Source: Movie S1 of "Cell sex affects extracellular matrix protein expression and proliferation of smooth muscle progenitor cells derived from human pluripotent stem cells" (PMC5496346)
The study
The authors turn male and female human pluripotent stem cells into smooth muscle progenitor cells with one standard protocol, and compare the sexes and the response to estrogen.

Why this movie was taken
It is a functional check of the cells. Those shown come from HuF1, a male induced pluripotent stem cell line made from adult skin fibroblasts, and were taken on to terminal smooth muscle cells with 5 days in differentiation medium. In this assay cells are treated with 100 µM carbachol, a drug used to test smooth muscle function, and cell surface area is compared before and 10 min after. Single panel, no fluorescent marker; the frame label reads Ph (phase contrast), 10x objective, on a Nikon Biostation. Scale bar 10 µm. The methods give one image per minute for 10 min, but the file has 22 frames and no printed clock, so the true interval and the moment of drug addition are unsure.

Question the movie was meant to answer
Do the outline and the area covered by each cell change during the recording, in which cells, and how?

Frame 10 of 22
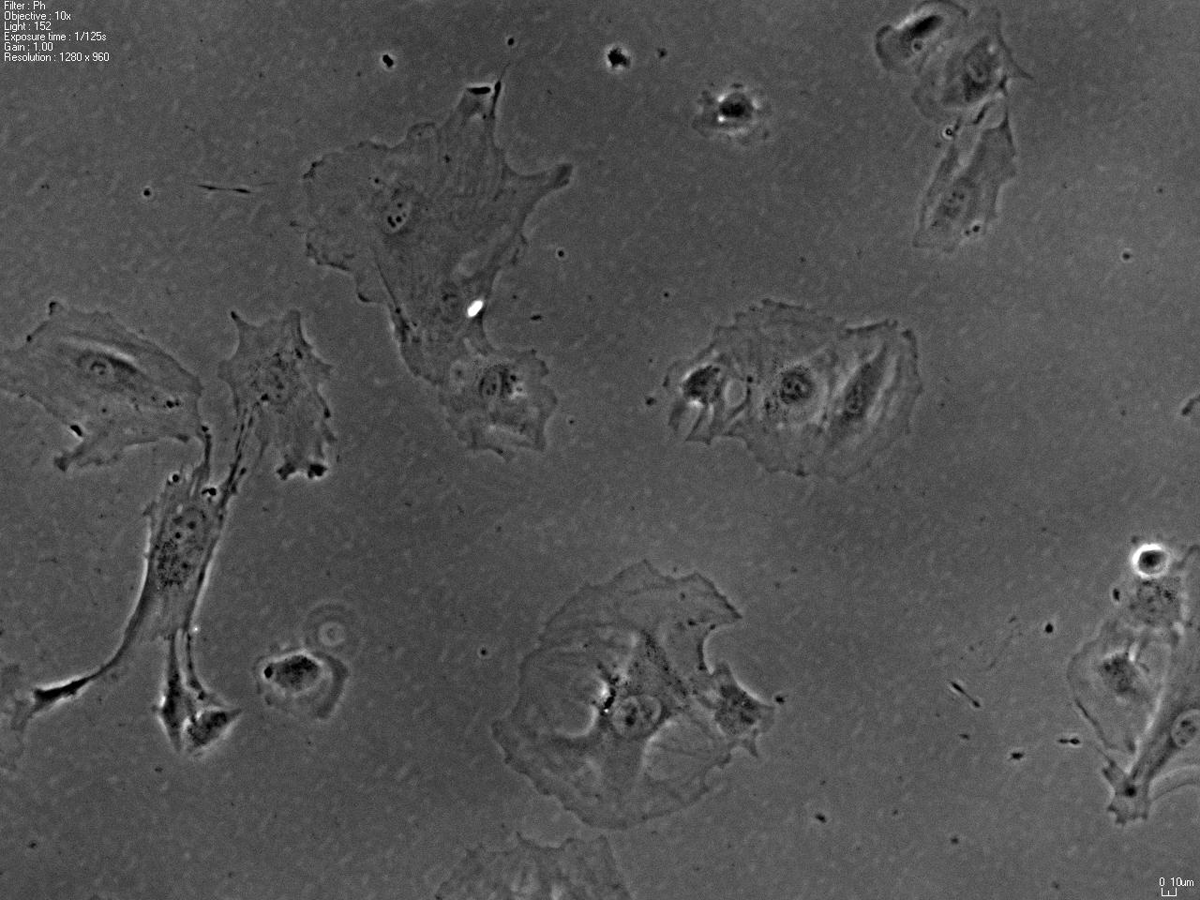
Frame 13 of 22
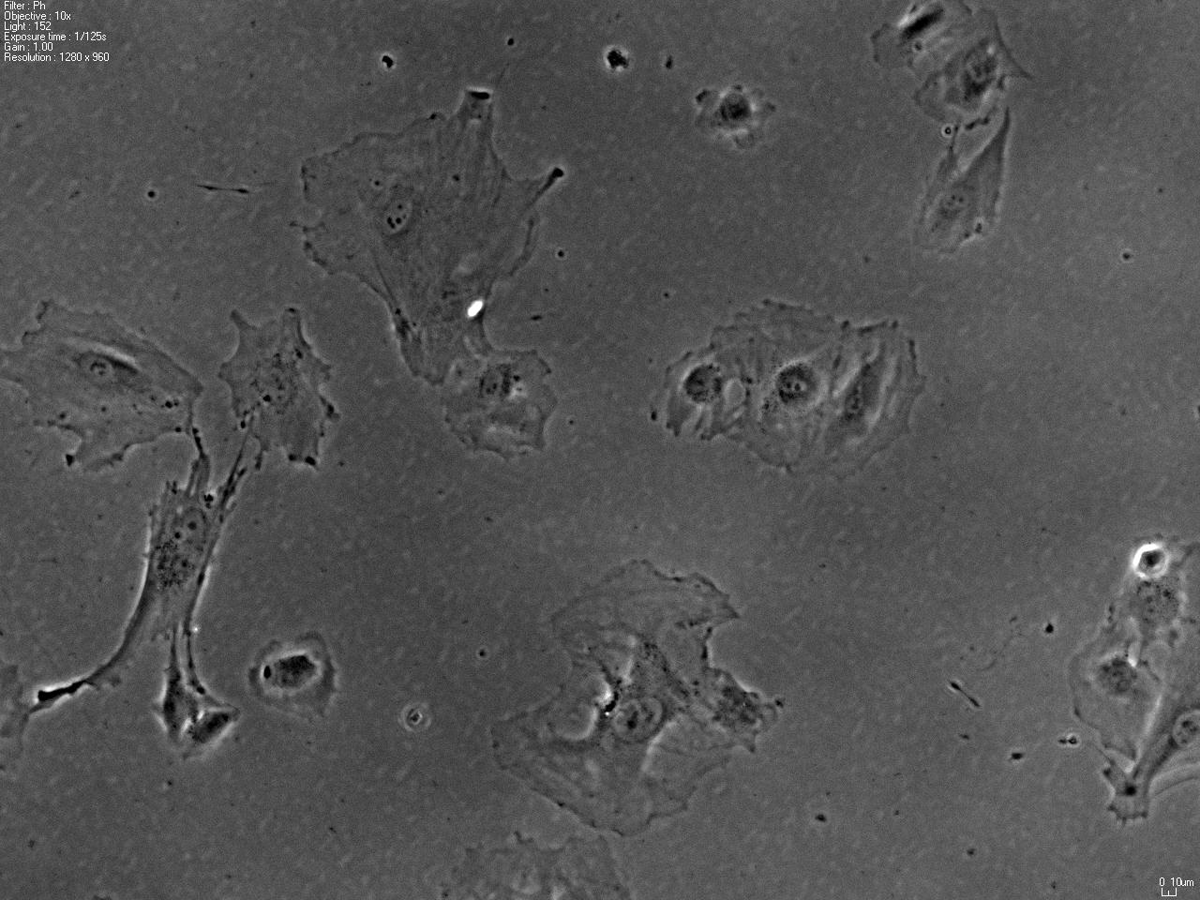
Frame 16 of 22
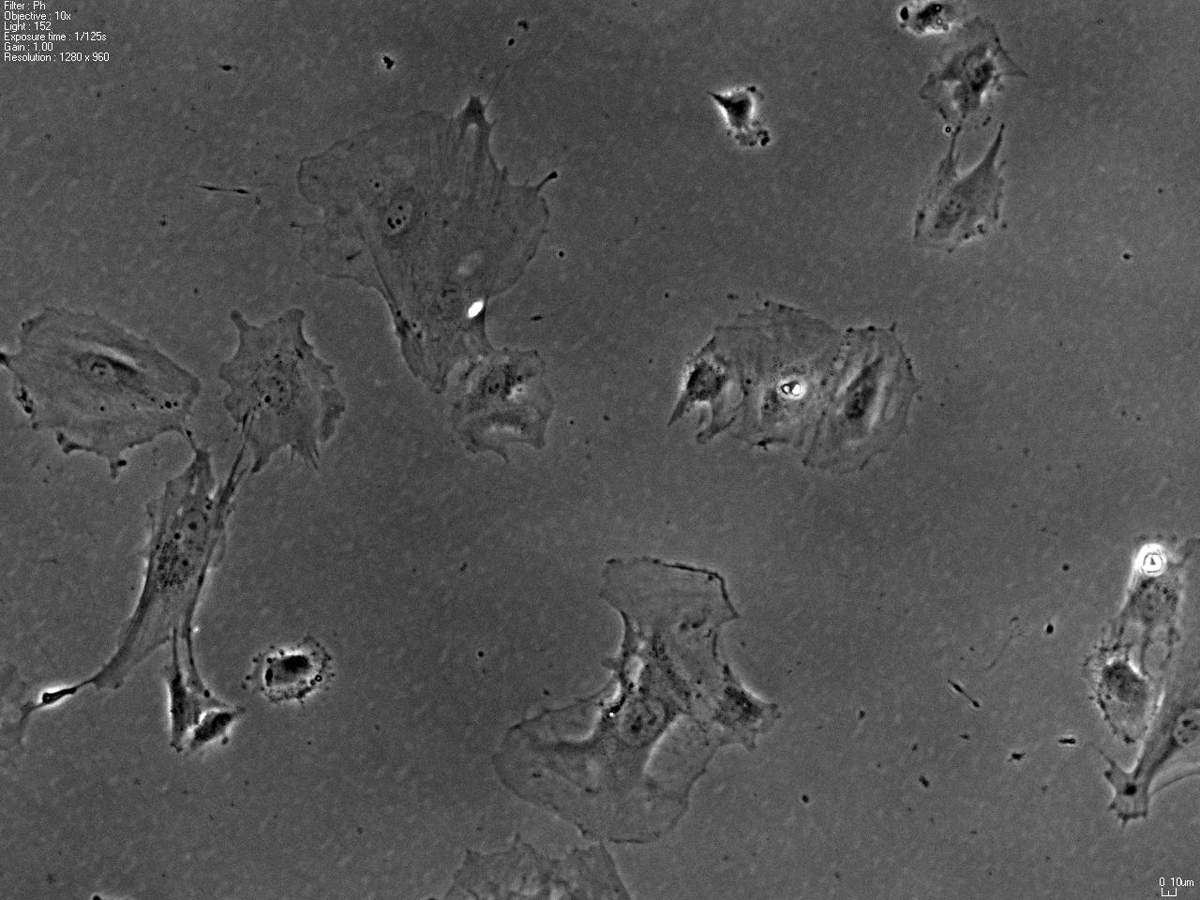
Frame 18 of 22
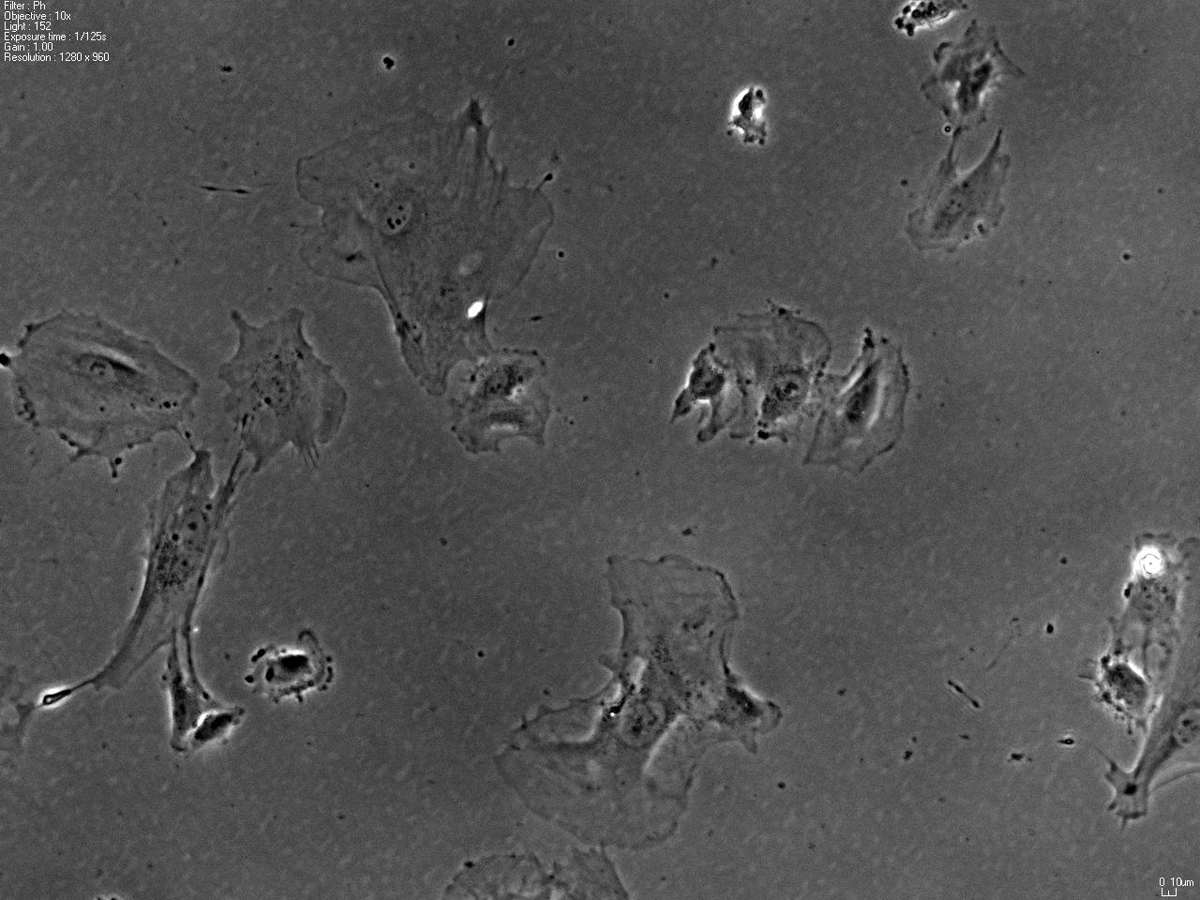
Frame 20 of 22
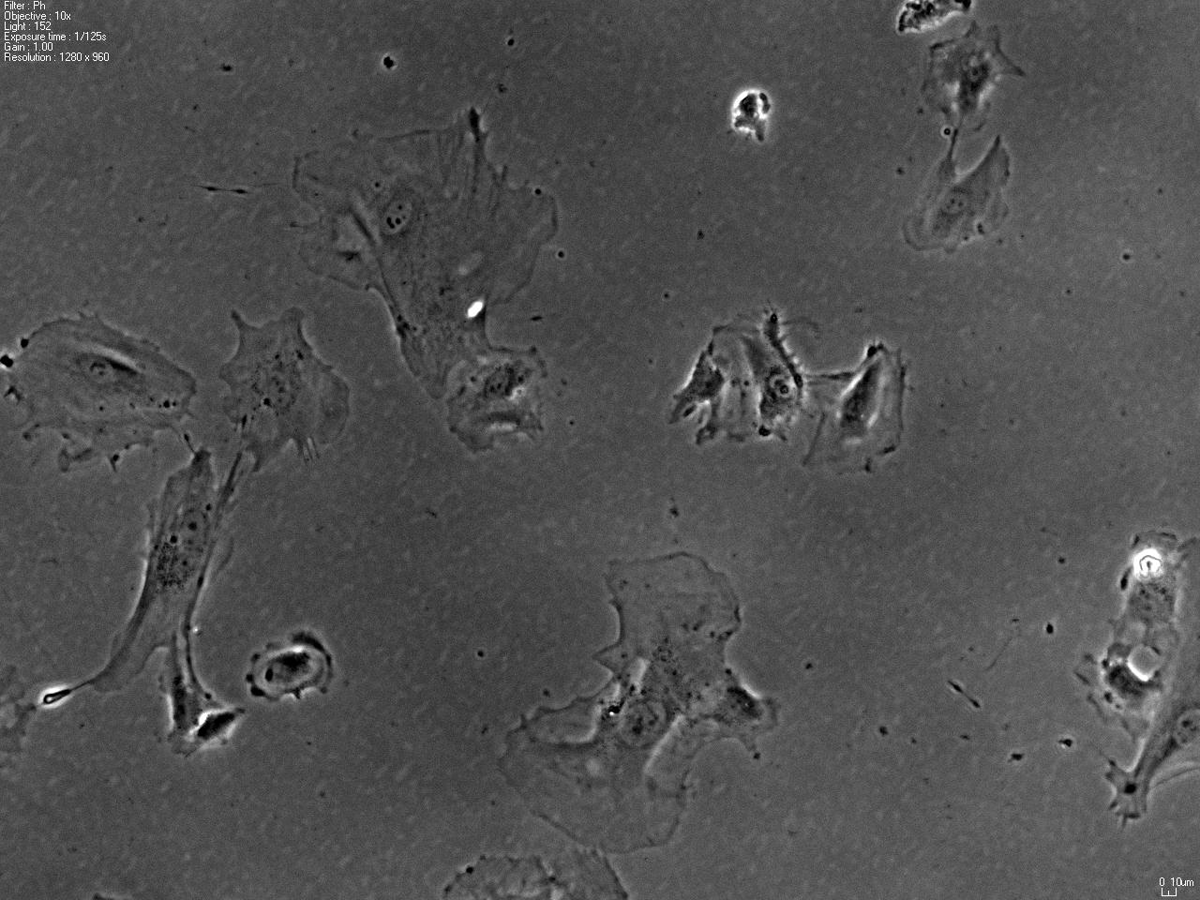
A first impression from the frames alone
The nuclear region condenses and flashes phase-bright for one frame before the cell loses most of its lamella. Seen: the nuclear region is flat with visible nucleoli at frame 14, dark and compact at 15, brilliantly phase-bright at 16 and flatter again at 17. The lower margin draws in around 16-17, and the main loss toward the right neighbour follows at 18-20. Inference: cortical or perinuclear contraction mounds the cell body while the margin is still anchored, and the mound collapses once adhesions yield, so central contraction comes before area loss. Alternatives are brief nuclear or cytoplasmic shape change under compression, or a transient bleb.

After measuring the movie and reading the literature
One cell's centre flashes bright during retraction
In one of ten cells examined, the nucleus-containing centre shrinks and turns brilliantly bright for a single frame and then relaxes, but that cell's lower edge was already pulling in, so the flash looks like a brief peak within a contraction and not its first step.

A spread smooth muscle cell lies flat like a fried egg. When it contracts, its edge pulls in and its middle, holding the nucleus, should rise. The first reader saw the middle cell of a three-cell group darken and flash bright for one frame, and proposed that the centre contracts before the edge gives way.

What cannot be tested comes first. The movie has no height, calcium or force signal, no mark of drug addition and no untreated partner; the paper's other two movies are slow dark-field mitosis films.

The flash is real, in 1 of 10 cells boxed. Very bright pixels over the nucleus go from 1 to 56, 240 and 1 in frames 14 to 17, and the dark area around the nucleus falls from 871 px in frame 14 to 195 in frame 16 and returns. There is no drift and no jump in the empty background at that frame. A drifting particle is unlikely: the centre is already compact in frame 15, two nucleolus-like dots become two bright spots, and no blurred object is seen arriving or leaving. An already round cell supports thickening: its dark centre brightens from frame 14, peaks at 16 and fades. Established optics explains this, since a thick enough object inverts from dark to bright in phase contrast. Height itself is inferred.

The order of events is only half right. The lower edge sat still to frame 13, then moved 7, 13 and 24 px inward by frames 14, 15 and 16, out of 30 px. Nearly half of that came before the flash. The upper edge held through frame 17 and gave way in frames 18-20, as did the right side. So one side slipped while another held.

Other cells do not follow a centre-first rule. The bottom cell pulls in by frame 14 while its nucleus stays flat; the small top cell draws in first and brightens afterwards, and stays bright; a left-hand cell gains only a bright halo around a dark nucleus.

The source paper reports endpoint area loss only in the passages read, and none of the four figures opened shows this assay. Rounding endothelial cells are known to show smaller, taller nuclei (PMC12910434), and contraction alone can round attached cells (PMC10165398). What remains new is a brief reversal in one cell, a small detail of a familiar process. A bleb over the nucleus is the main rival left; a fast z-stack with a nuclear label would settle it.

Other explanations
1) Transient bleb or vacuole over the nucleus. FOR: dark beads appear at several cell edges from frame 14, round lucent bodies in neighbours. AGAINST: dark perinuclear material disappears with the flash and the body is centred on the nucleus. About 14%.
2) Floating particle in frame 16. FOR: one frame only; floaters move tens of px per frame (frames 9-12). AGAINST: no blurred ring near the cell in the frame 15 or 17 difference maps; within about 6 px of the nucleus; compaction begins in frame 15; nucleolus-like pair seen as two bright spots. Texture correlation does not decide it: it falls to 0.46 (15-16), 0.54 (16-17) and 0.19 (15-17) in the annulus, but also stays low later while the cell moves. About 7%.
3) Focus or exposure change. FOR: step at 13-14; a static debris box also brightens slightly, 71.5 to 73-76 in frames 14-19. AGAINST: empty patches are steady at 16, flat nuclei do not brighten. About 2%.
4) Injury or death condensation. AGAINST: reverses in one frame. About 2%.

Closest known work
NEAREST: PMC12910434 (opened): endothelial cells that progressively round up show falling nuclear cross-section with falling spread area before detachment, read as vertical nuclear rounding (nuclear drop model). Same: compact nucleus with loss of spread. Differs: endothelium under shear, progressive, no one-frame reversal. LEFT AS NEW: only the brief reversal, in 1 cell.
PMC10165398 (opened): interphase HeLa rounding needs ROCK/actomyosin; calyculin A alone rounds cells. Differs: no agonist, no flash in the passages read.
PMC4157833 (opened): trypsin de-adhesion in phase contrast, contractility-dependent area loss. Differs: the passages read concern area.
PMC6449838 (opened): hiPSC vascular smooth muscle; carbachol raises calcium, endothelin reduces cell area. Differs: no nuclear shape in the passages read.
PMC7017107 (opened): SUN2 loss lowers smooth muscle cell and nuclear area at constant nuclear volume. Differs: not agonist dynamics.

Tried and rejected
Automatic area segmentation was noisy for the island and for the other cells (big top cell swings 58000-69000 px, left cell outline merges with a neighbour), so area is used only loosely and edge tracing and kymographs carry the timing. Per-column darkest-pixel edges jumped to background. A first nuclear box missed the nucleus. My first reading counted the left cell at (290,690) as a second centre peak; zooming showed a halo with a dark nucleus, so it was withdrawn. Annulus texture correlation was dropped as evidence against a particle. Centre-first order failed as a general rule.

